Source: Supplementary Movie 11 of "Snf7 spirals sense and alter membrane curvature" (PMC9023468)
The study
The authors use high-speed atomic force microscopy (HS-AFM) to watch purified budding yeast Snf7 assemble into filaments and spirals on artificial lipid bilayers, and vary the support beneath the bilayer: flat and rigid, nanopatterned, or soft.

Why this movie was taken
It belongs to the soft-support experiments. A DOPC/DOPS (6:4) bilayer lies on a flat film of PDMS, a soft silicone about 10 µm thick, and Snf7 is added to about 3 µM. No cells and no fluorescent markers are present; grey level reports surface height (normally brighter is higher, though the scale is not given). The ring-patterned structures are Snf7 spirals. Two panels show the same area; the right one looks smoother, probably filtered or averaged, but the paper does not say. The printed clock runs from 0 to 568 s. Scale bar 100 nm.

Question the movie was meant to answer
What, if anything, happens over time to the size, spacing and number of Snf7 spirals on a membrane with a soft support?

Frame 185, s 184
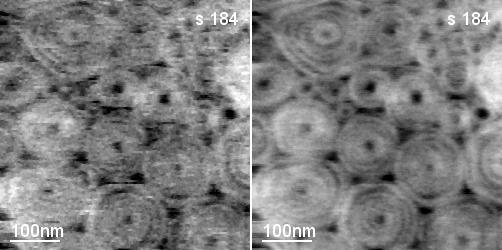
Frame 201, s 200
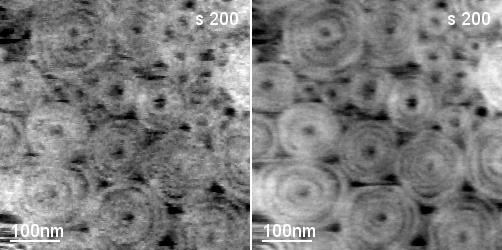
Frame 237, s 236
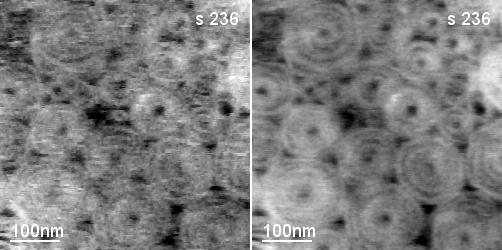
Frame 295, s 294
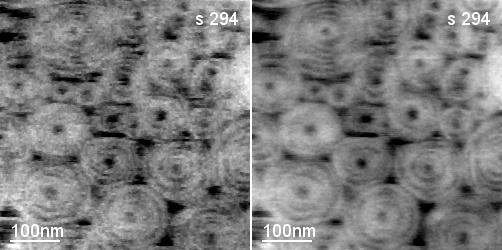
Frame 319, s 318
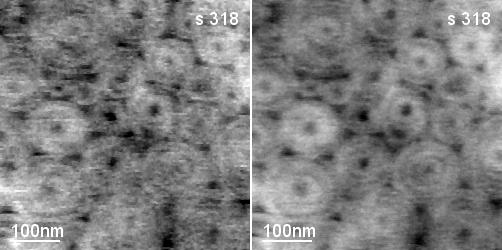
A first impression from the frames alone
A mesh of tiny rings gives way to a few larger coils, while the total coil count still rises. Seen in frames: at about 184-210 s this region holds many small pits and rings, roughly 35-60 nm wide. By about 308-324 s a few better defined coils, about 75-80 nm wide, stand there. Local ring number seems to fall while ring size grows. Inference: tiny rings may be short-lived nuclei, of which a few win filament or fuse. If so, crowding would proceed by nucleation followed by local selection, not only by adding coils. The fate of individual rings is not resolved.

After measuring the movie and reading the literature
Some crowded protein rings grow while neighbours vanish
In one crowded corner of one movie, half of the small pits formed by the protein Snf7 disappear in about two and a half minutes while two rings widen into coils, and one of those coils appears to hop sideways by about its own radius within a few seconds; whether any rings fused could not be settled.

What could not be shown comes first. Ring loss does not repeat in Movie 10, made on the same soft support, where 54 of 57 small rimmed pits last f111-255 and 54 of 56 last f255-399. Lost ring area could not be weighed against gained coil area, and no coil could be followed with certainty through the blurred frames of the key event.

Snf7 filaments lie here as flat coils on a soft support. The first reader saw a mesh of tiny rings give way to a few larger coils and suggested that nuclei compete or fuse.

In the upper right corner that pattern is there, in part. By the same tracking rule, 6 of 12 rimmed pits survive f181-325, against 15 of 20 in the rest of the movie. By hand, about seven pits become four objects. Both counts can include gaps. Ring A widens from 28 nm radius to 46 nm by f289, though later fits read 32-38 nm; coil C goes from about 30 to 38-40 nm. The third large object, B, was already 36-42 nm at the start. E fades near f200, P becomes a gap, and D narrows to a slit after lasting well over 100 s, so these are not short-lived nuclei.

At f311-315 the C pit and D slit are replaced by one coil between them. Local correlation falls to 0.29 against a median of 0.91, while the far field stays near 0.9 without shifting. Adjacent coils also shift. Median outer radius is 38 nm before and 39 nm after, and the centre moves about 39 nm. I read this as coil C moving into space given up by D. Flat fusion would predict about 43-47 nm, but the D fits are weak, the first two windows after read 32 and 48 nm, and the coil then brightens, so fusion with stacking is not excluded. One similar small recentring appears in Movie 10 at f133-137.

The paper already reports and plots shrinking old spirals and growing new ones, stunted rings and collapsing stacks (Fig. 6), filament exchange in doublets (Fig. 5) and in-place height switching (Fig. 8). I found no mention of vanishing rings or sideways moves; the mesh is uncoloured in Fig. 7c.

Verdict: local coarsening in one region of one movie, with one jump. The counts and radii are seen; competition for space, coil identity and the fate of lost protein are untested.

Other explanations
1. Fusion of C and D (about 17%). For: two pits are replaced by one lying between them within about 4 s; the new coil turns brighter at f320, so extra material could be stacked; one window reads 48 nm. Against: merged flat area would predict about 43-47 nm (38 nm plus a D of 20-28 nm) and the median is 39 nm, but the D fits are weak, so this test is only moderate; D no longer looked like a ring.
2. A filament-linked doublet handing its filament to one side (about 13%). For: spirals in doublets exchange filament (Fig. 5). Against: no linker seen here; on mica the reported direction is one spiral becoming two.
3. Most lost pits were gaps between filaments, not rings (about 10%). For: P ends as a gap and the detector counts gaps. Against: A, D and P have rims on all sampled directions at f113-177.
4. Artefact such as splice, drift, registration or tip force (about 5%). Against: the jump is local, in both panels, with the field unmoved. Tip pushing as a trigger cannot be excluded.

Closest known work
Nearest: PMC9023468 (source, opened). Same: shrinking old spirals, growing new ones in vacated space on PDMS; on mica, filament exchange between paired spirals. Left as new: loss of some small rings beside growing ones in one region, and one sideways move of a coil.
PMC11919738 (Vipp1 spirals and rings by fast AFM; opened by keyword): filaments curl and close into rings; notes that Snf7 spirals deform to polygons and fragment at the perimeter. Differs: another protein; no loss of neighbouring rings in the passages read.
PMC9612822 (ESCRT-III filament model; opened by keyword): only reference-list hits.
PMC4720517 was seen only as a search opening, not opened. Earlier mica studies of Snf7 spring relaxation and turnover did not appear in searches, so prior report there is not excluded.

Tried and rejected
Whole-field drift correction from block averages was biased by coil movement and dropped for local work. The automatic pit count is weak, since gaps score as rings. Pit tracks for A after f209 and T after f285 jumped to gaps. The first small-ring fits failed (nan); the repeat gave weak fits for D and P, so lost ring area could not be set against gained coil area. Some C fits at f229, f269, f307 and f311 locked onto inner edges (18-24 nm), so C was refitted with a wider lower limit. A splice was tested with control boxes and rejected. General loss of rings was tested in Movie 10 and not found.

